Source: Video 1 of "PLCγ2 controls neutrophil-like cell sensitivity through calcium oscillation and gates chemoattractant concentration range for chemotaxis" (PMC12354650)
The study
The authors use differentiated human neutrophil-like HL60 cells, either control (CTL) or with stable knockdown of the phospholipase PLCγ2 (plcg2kd, about 90% knockdown), and examine calcium signalling, downstream signalling and migration in response to chemoattractants.

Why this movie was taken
It compares calcium in the two cell types when the chemoattractant fMLP is added evenly to the dish, here at 10 nM (dose taken from the file number; sister movies use 1 and 0.1 nM). Top row CTL, bottom row plcg2kd. Columns, left to right: Fluo-4 (green, brighter when cytosolic calcium rises); Alexa 633 dye mixed with the fMLP (red, shows when the stimulus arrives); transmitted light (grey); merge. Confocal, same imaging settings for both cell types; printed clock 0 to 60 s, 31 frames, so about 2 s apart. Printed scale bar 20 µm. The first and last frames look like different fields or cell densities, so do not assume the same cells are seen throughout.

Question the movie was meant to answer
Does the Fluo-4 signal change around the arrival of fMLP, in which cells and with what timing, and do the two rows differ?

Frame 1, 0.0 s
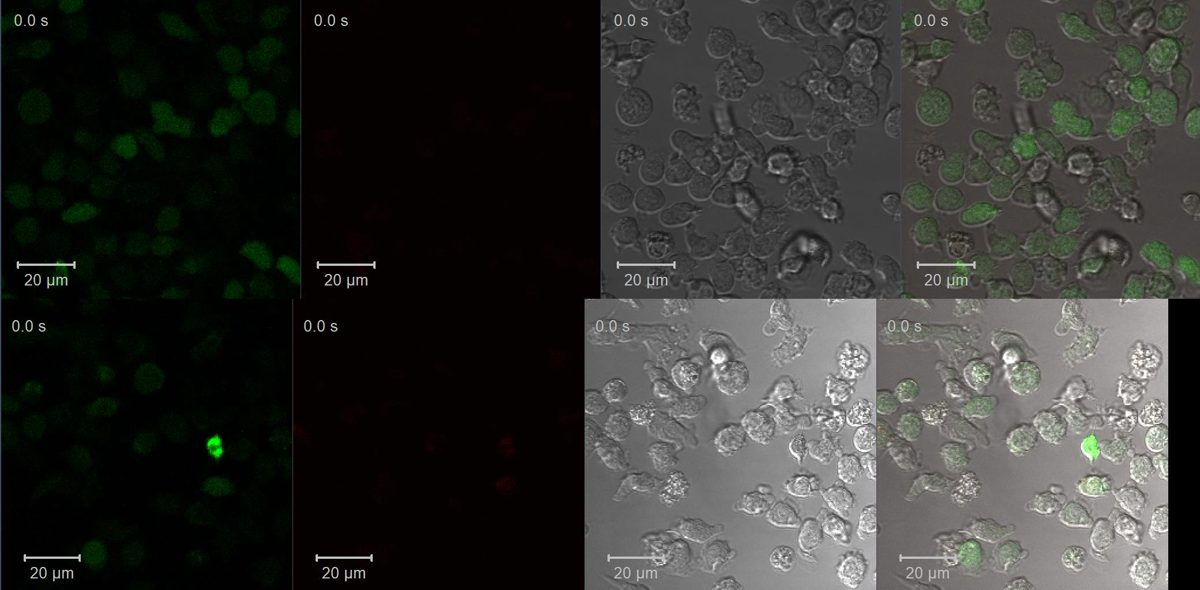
These differentiated HL60 cells detect the bacterial peptide fMLP through formyl peptide receptors coupled to Gi. In neutrophils generally, the freed Gβγ activates phospholipase C, which cuts PIP2 into diacylglycerol and IP3. IP3 opens calcium channels in the ER, and emptying of the store then triggers calcium entry across the plasma membrane. PLCβ2/β3 are the classical enzymes for this receptor, whereas PLCγ2 is better known downstream of tyrosine kinases. Knocking down PLCγ2 therefore tests whether it also contributes to the chemoattractant's calcium signal.

Both populations are still at rest: the Alexa 633 tracer has not filled the medium, and the faint signal over a few cells is probably autofluorescence or bleed-through. Control cells hold low to moderate Fluo-4 that varies from cell to cell, while most plcg2kd cells look dimmer. That could mean lower resting calcium, but Fluo-4 is not ratiometric, so uneven dye loading could explain it too; each cell's change from its own baseline matters more. One shrunken plcg2kd cell is already intensely bright before any stimulus, perhaps damaged or spontaneously active, so it cannot count as an fMLP response. Both rows mix round, elongated and ruffled cells, suggesting some are already polarised; a few coarsely granular ones may be unhealthy.

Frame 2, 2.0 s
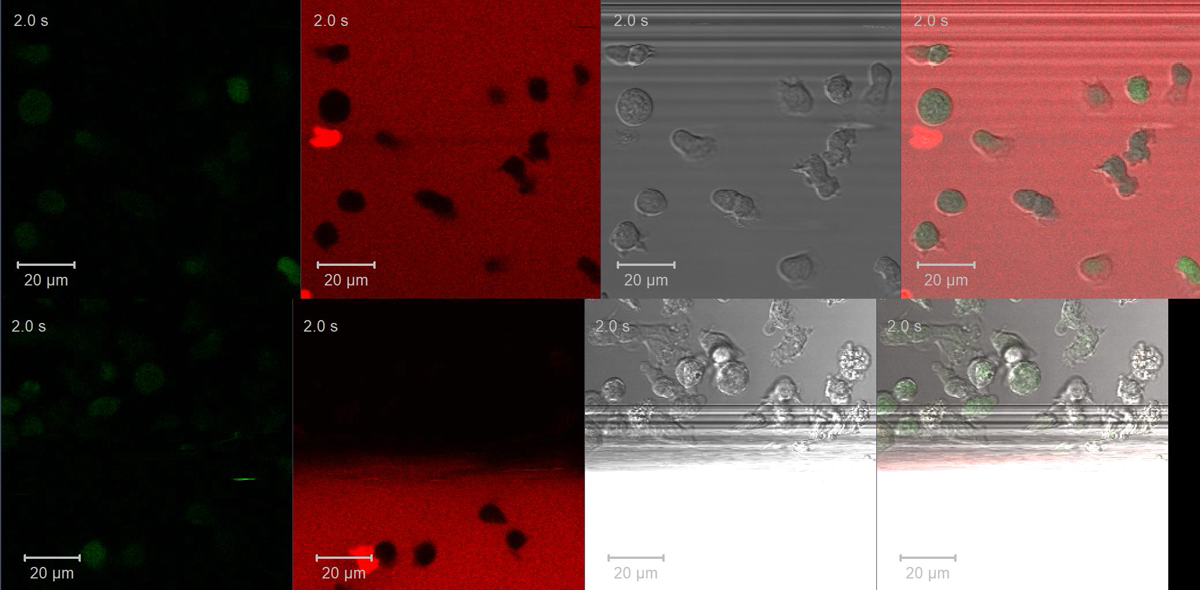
FMLP has just reached both populations, but calcium has not yet risen in either. In the control field the Alexa 633 tracer already fills the medium, and most remaining cells exclude it as dark silhouettes, so their membranes are intact. An intensely labelled body may be a permeabilised cell or a dye clump. Fluo-4 in retained cells, such as the large round one, is no brighter than before and perhaps slightly dimmer. That fits the lag for receptor, G-protein and IP3 steps, which in neutrophils commonly takes seconds.

The stimulus reached the plcg2kd cells partway through the scan: those imaged earlier still represent rest, while only those imaged later are exposed. Their response clock therefore starts slightly later than the controls'.

Many control cells have vanished, probably because flow swept away weakly attached ones; the pre-activated plcg2kd cell is reduced to a streak, suggesting it was displaced too. Dimming across the field thus partly reflects cell loss, and only retained cells can be compared.

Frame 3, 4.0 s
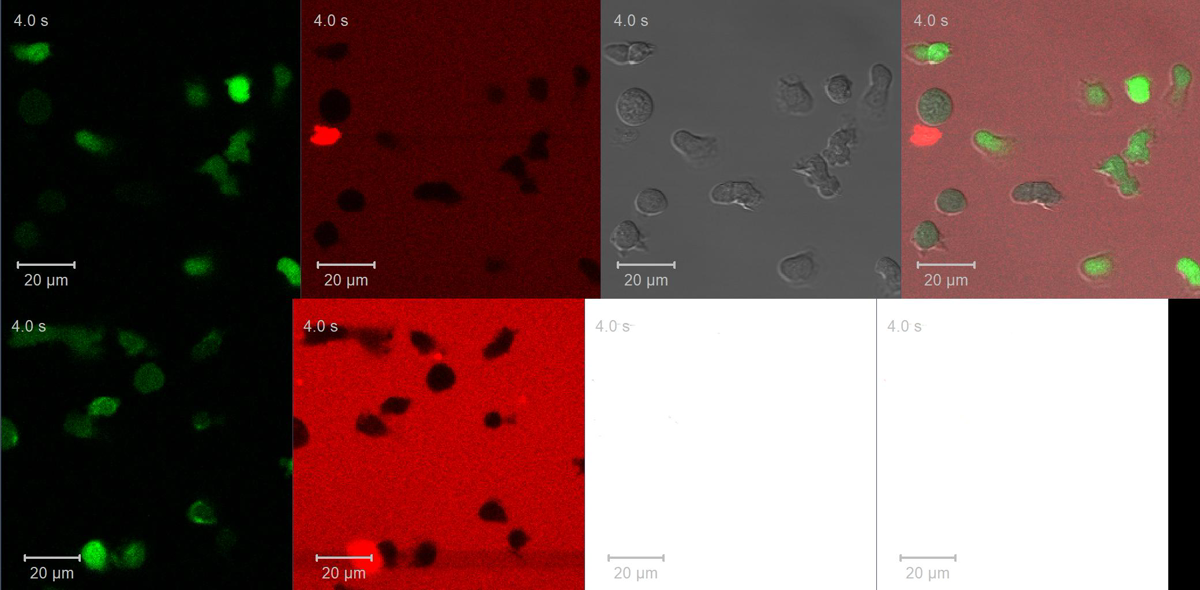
Calcium is now rising in both populations, within about 2 s of fMLP's arrival, a delay that fits IP3-driven release from the ER, though entry could already contribute. Among control cells that stayed in place, most elongated or ruffled ones and a small compact one brighten sharply in Fluo-4, typically about sixfold over rest. The large round cell, other rounded cells and an elongated pair stay dim; they may have few fMLP receptors, perhaps from incomplete differentiation, or respond later.

The plcg2kd cells respond too, and across the field. Their absolute Fluo-4 is mostly lower, but they also started dimmer, so the typical rise is still about fivefold. The large round cell nearly triples, several upper cells rise more than fivefold, one lower cell becomes the brightest, and another shows signal around a dark centre, probably the nucleus. A rounded lower cell stays very dim. About 90% knockdown therefore does not abolish the early signal; PLCβ or residual PLCγ2 could support it.

These cells met fMLP slightly later, and their tracer is brighter while the controls' has faded, suggesting incomplete mixing and unequal local doses. Weaker average brightness is therefore not evidence of a knockdown defect.

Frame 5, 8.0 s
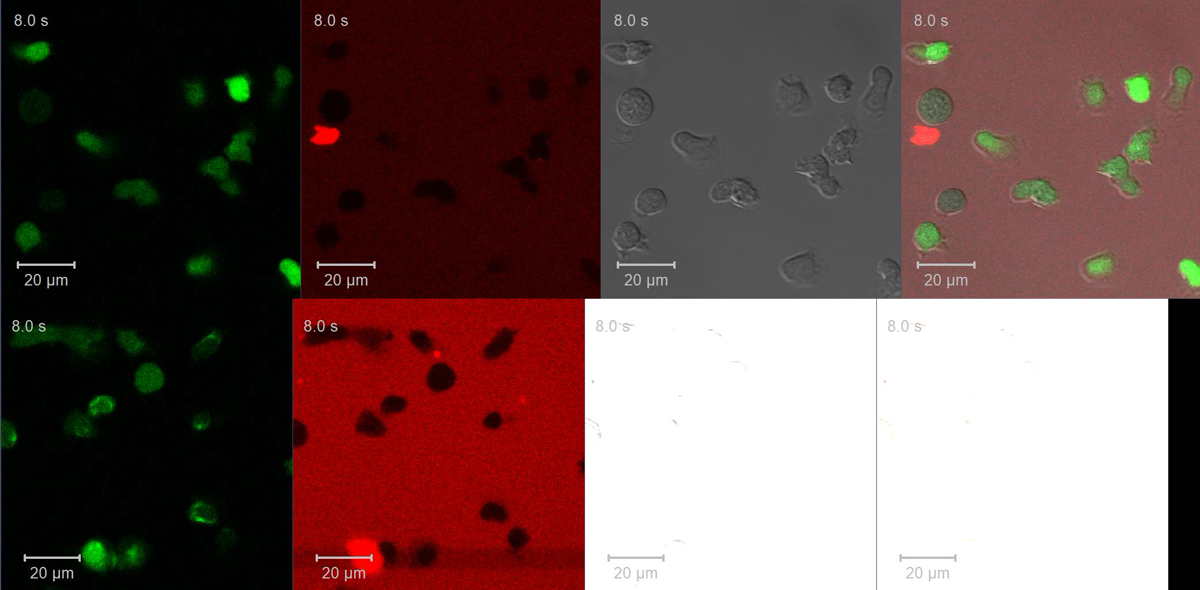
Calcium is still recruiting late responders among the control cells while the early ones hold most of their rise. The elongated pair, dim at 4 s, switches on by 6 s and stays bright at 8 s, as does the rounded, spiky cell near the lower edge. Both therefore respond, only later, as the last note allowed. All share the same medium, so the delay probably reflects each cell's receptor number, PLC activity or store filling. The large smooth round cell and a smaller round one remain at their resting level. Most early responders peak at 6 s and have since lost little, consistent with continued release or store-operated entry nearly matching calcium removal.

The plcg2kd cells show no silent cell abruptly switching on, but some keep climbing. The large round cell goes from nearly threefold over rest at 4 s to more than fourfold at 8 s, and the small tailed cell gains until 6 s; the brightest lower cell has become a little dimmer and patchier. Several have uneven signal at rims or around dark centres, perhaps because Fluo-4 is excluded from the nucleus or trapped in organelles. Relative to their own baselines the two populations overlap, so a weaker knockdown response is not established here.

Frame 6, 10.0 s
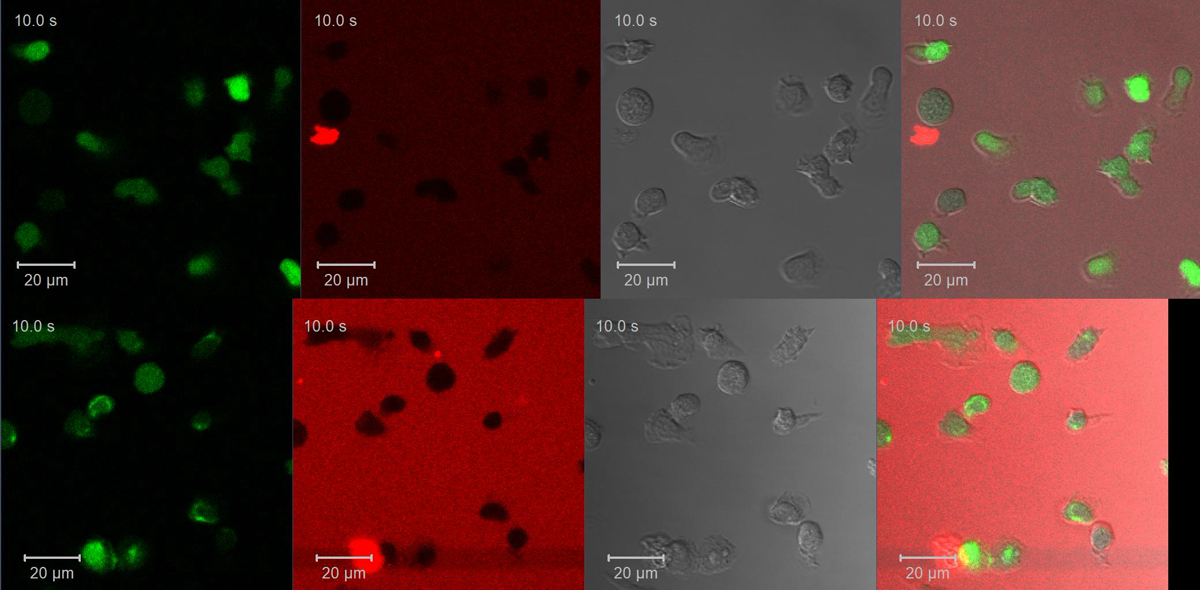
Calcium is near its plateau in both populations, but the cells are no longer in step. Among controls, the late elongated pair and the small compact cell keep nearly the same Fluo-4 as at 8 s, so release plus any entry roughly balances pumping back into the ER and out of the cell. The spiky cell has already lost nearly a fifth and the broad cell near the lower edge about a tenth, so removal is beginning to win there. The large smooth control cell stays dim. The smaller round one is also dim, though its outline looks slightly less circular, possibly an early protrusion.

The plcg2kd cells mostly hold or fade slightly, while the large round cell reaches its maximum only now, nearly fivefold over rest and later than most controls. Transmitted light, saturated at 8 s, again shows that many are spread, ruffled or polarised, one with a thin tail, so the knockdown has not caused a general failure to adhere or change shape. Some broad, thin lamellae may look dim simply because they contain less dye-filled cytoplasm. One rounded lower cell excludes the tracer yet remains nearly dark, so it is intact but poorly loaded or weakly responsive.

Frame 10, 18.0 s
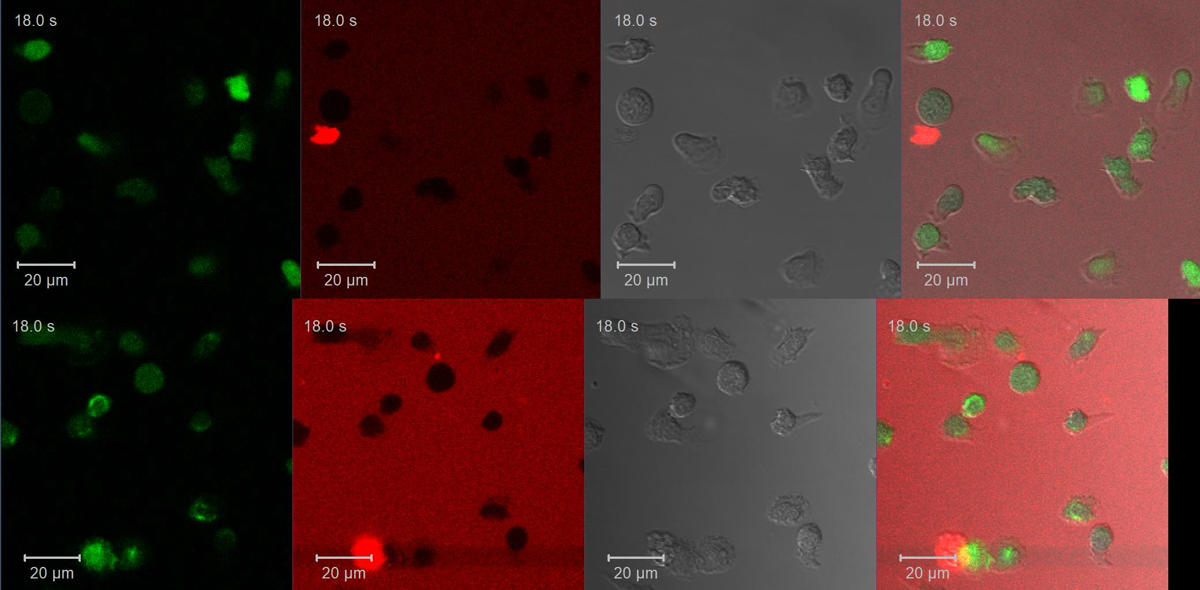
Calcium is now being cleared in the control cells. Fluo-4 in the elongated pair and the spiky cell falls to about half of its peak by 18 s while both keep excluding the tracer, so this is probably a real fall. The broad cell near the lower edge fades even more, but its tracer silhouette weakens too, so thinning or focus contributes. The small compact cell loses less than a fifth and remains the brightest. Pumping into the ER and out of the cell probably now exceeds release and entry as receptor signalling desensitises; the uneven decline argues against bleaching alone.

The smaller round control cell stretches into a pear shape while its Fluo-4 stays at the resting level, supporting the earlier hint of a protrusion. Polarisation here apparently needs no large calcium rise; Gi-driven PI3K and Rac signalling to actin is a plausible route.

Most plcg2kd cells fade too, the large round one by about a third from its peak with its silhouette unchanged. One keeps a bright rim around a dark centre, possibly trapped dye rather than sustained cytosolic calcium. The rounded lower cell, nearly dark at 10 s, begins to brighten at one side, a possible slow, late response.

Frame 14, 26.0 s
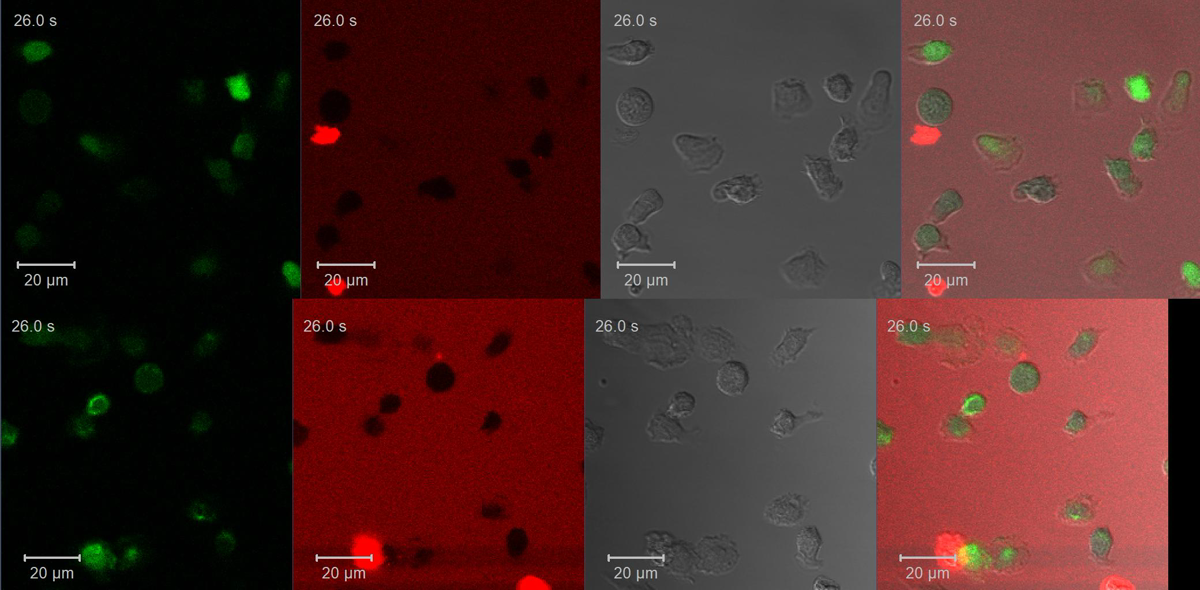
Control cells continue to clear calcium while reshaping, so the two processes are now separating. The elongated pair, perhaps one two-lobed cell, draws together into a shorter ruffled mass near the field centre and by 26 s has lost most of its Fluo-4, yet still excludes the tracer strongly. Because it still fills the optical section, its fading probably reflects a real fall in calcium rather than thinning. The spiky cell dims too, while the small compact cell stays bright, so recovery remains unequal. Other control cells push out broad, thin margins, and the pear-shaped cell remains elongated, suggesting that actin remodelling outlasts the calcium peak.

Among plcg2kd cells, one of the upper group loses Fluo-4 and tracer exclusion together, so thinning or focal drift explains at least part of its dimming. The bright-rimmed cell keeps its ring while its centre dims, favouring trapped dye at the rim, though sustained local calcium is possible.

Most plcg2kd cells show no delayed surge, but the rounded lower one does brighten late: a Fluo-4 cap forms at the end facing its flattened neighbour while its silhouette stays equally dark. That could be a slow calcium rise or dye-filled cytoplasm gathering there. Tracer-filled bodies entering both fields are probably drifting dead cells, not responders.

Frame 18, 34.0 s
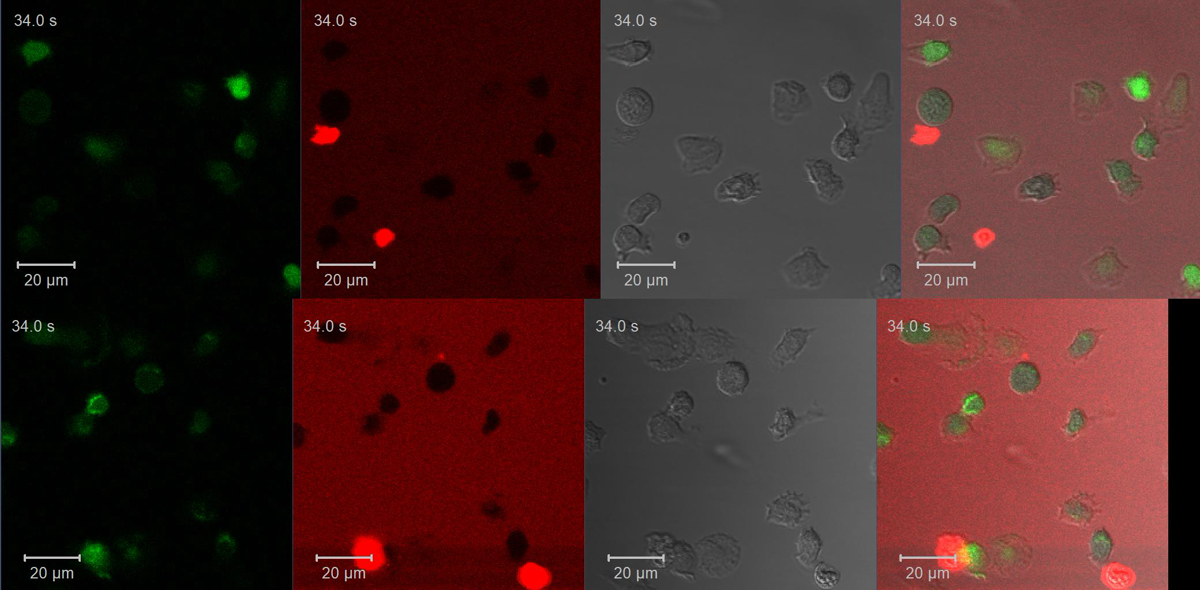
Both populations are now mainly remodelling their actin while calcium drifts lower in most cells, with no second release. Among control cells, the broad lower cell dims a little further, though its silhouette is nearly lost too. The small compact cell rounds up and is now about a third below its early peak, which may have been clipped, yet it remains the brightest, so even this slowest cell is recovering. The ruffled central cell formed from the elongated pair, already low in Fluo-4, keeps contracting and grows short spiky protrusions, so its edge activity does not need sustained high calcium. The pear-shaped cell shortens only by about a tenth and stays elongated, still without a Fluo-4 rise.

The plcg2kd cells also ruffle and spread, so this response survives the knockdown. A flattened lower cell loses Fluo-4 as its tracer silhouette fades, again partly thinning or focus. The bright-rimmed cell's ring is nearly as bright but less complete, while the rounded lower cell keeps its one-sided Fluo-4 cap as small points form along that end.

The tracer-filled body among the controls travels about 3 µm/s, far faster than neutrophils crawl, supporting passive drift.

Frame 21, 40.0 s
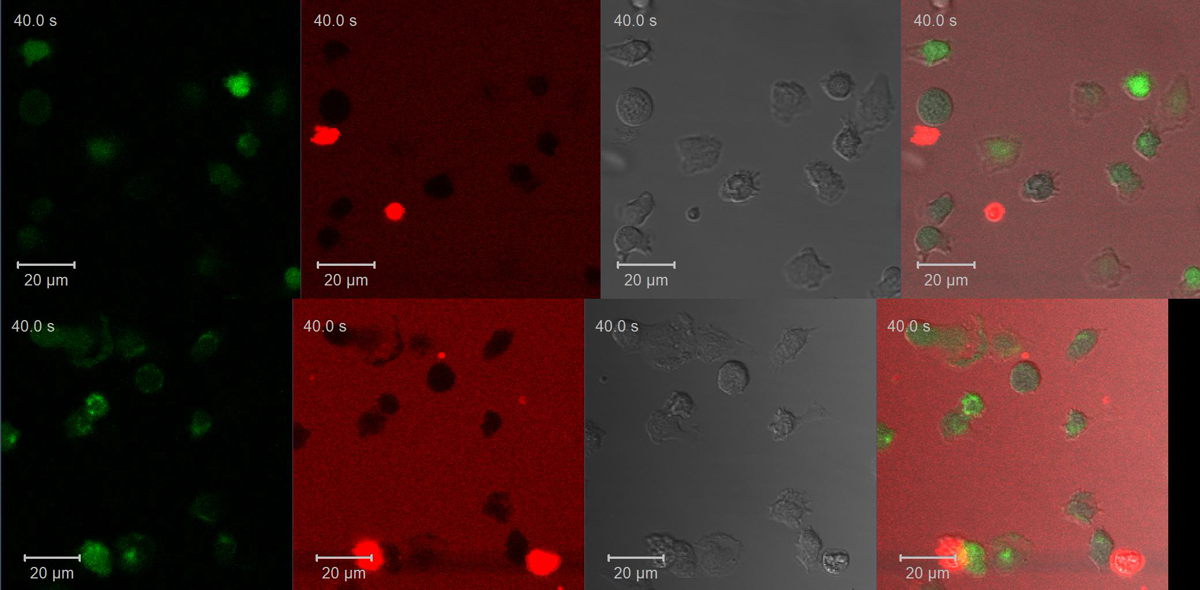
The plcg2kd cells seem to brighten again, but this is probably not a second calcium release. From 38 s, Fluo-4 strengthens in the upper group, including a curved cell margin, and in the flattened lower cell, which regains a bright centre. The same regions exclude the tracer more strongly, so more cytoplasm now lies in the optical section, and small tracer specks sharpen too. The large round cell, which fills the section throughout, hardly changes. A focus shift toward the spread cells explains this best, though moving ruffles or a local calcium rise could add to it.

Control cells show no comparable rebound. The small compact cell dims slightly and grows a spikier edge, still the brightest, while the ruffled central cell becomes rounder with Fluo-4 low. Edge remodelling thus continues in both populations without a clear new calcium wave.

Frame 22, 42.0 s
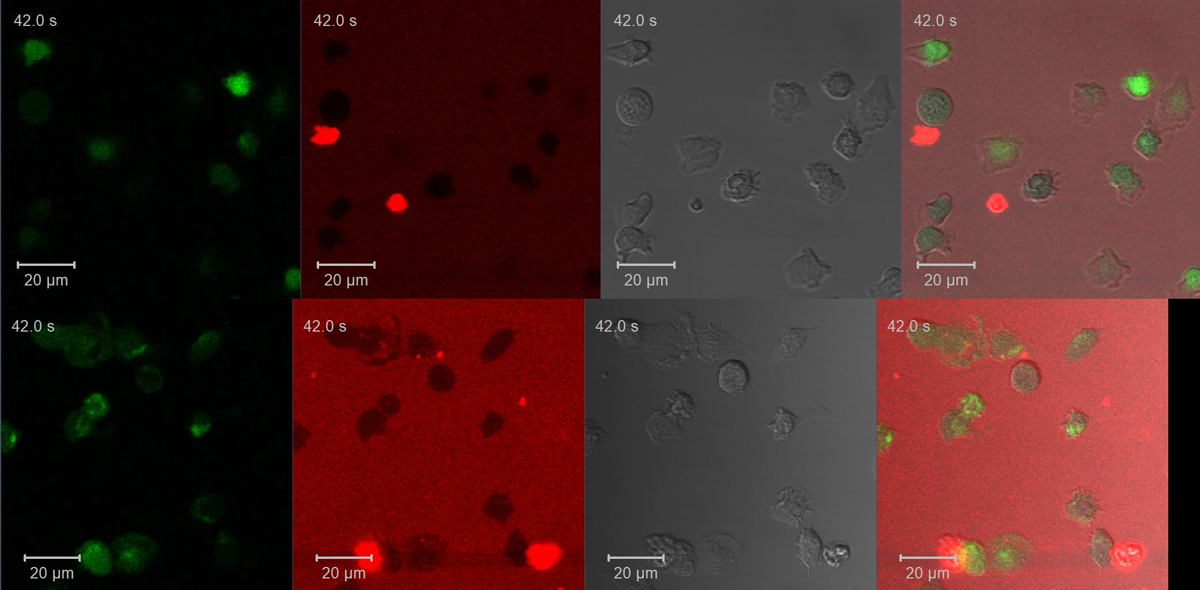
The plcg2kd cells still show no second calcium release. Fluo-4 spreads more evenly across the upper group and the flattened lower cell, but these cells also exclude tracer over wider, better-defined footprints, so more of their thin, adherent cytoplasm now lies in the optical section. The large round cell does the opposite: its Fluo-4 dims and its silhouette pales. Opposite changes in spread and round cells, within 2 s, fit a plane moving toward the glass better than a shared calcium rise. The small tailed cell has a brighter patch that could be local calcium, but one frame cannot separate this from focus. Tracer specks among the upper cells may be dye on or between them; uptake is not shown.

Control cells hold their low, uneven Fluo-4, with the compact cell still brightest, so late recovery is slow and only small edge changes continue.

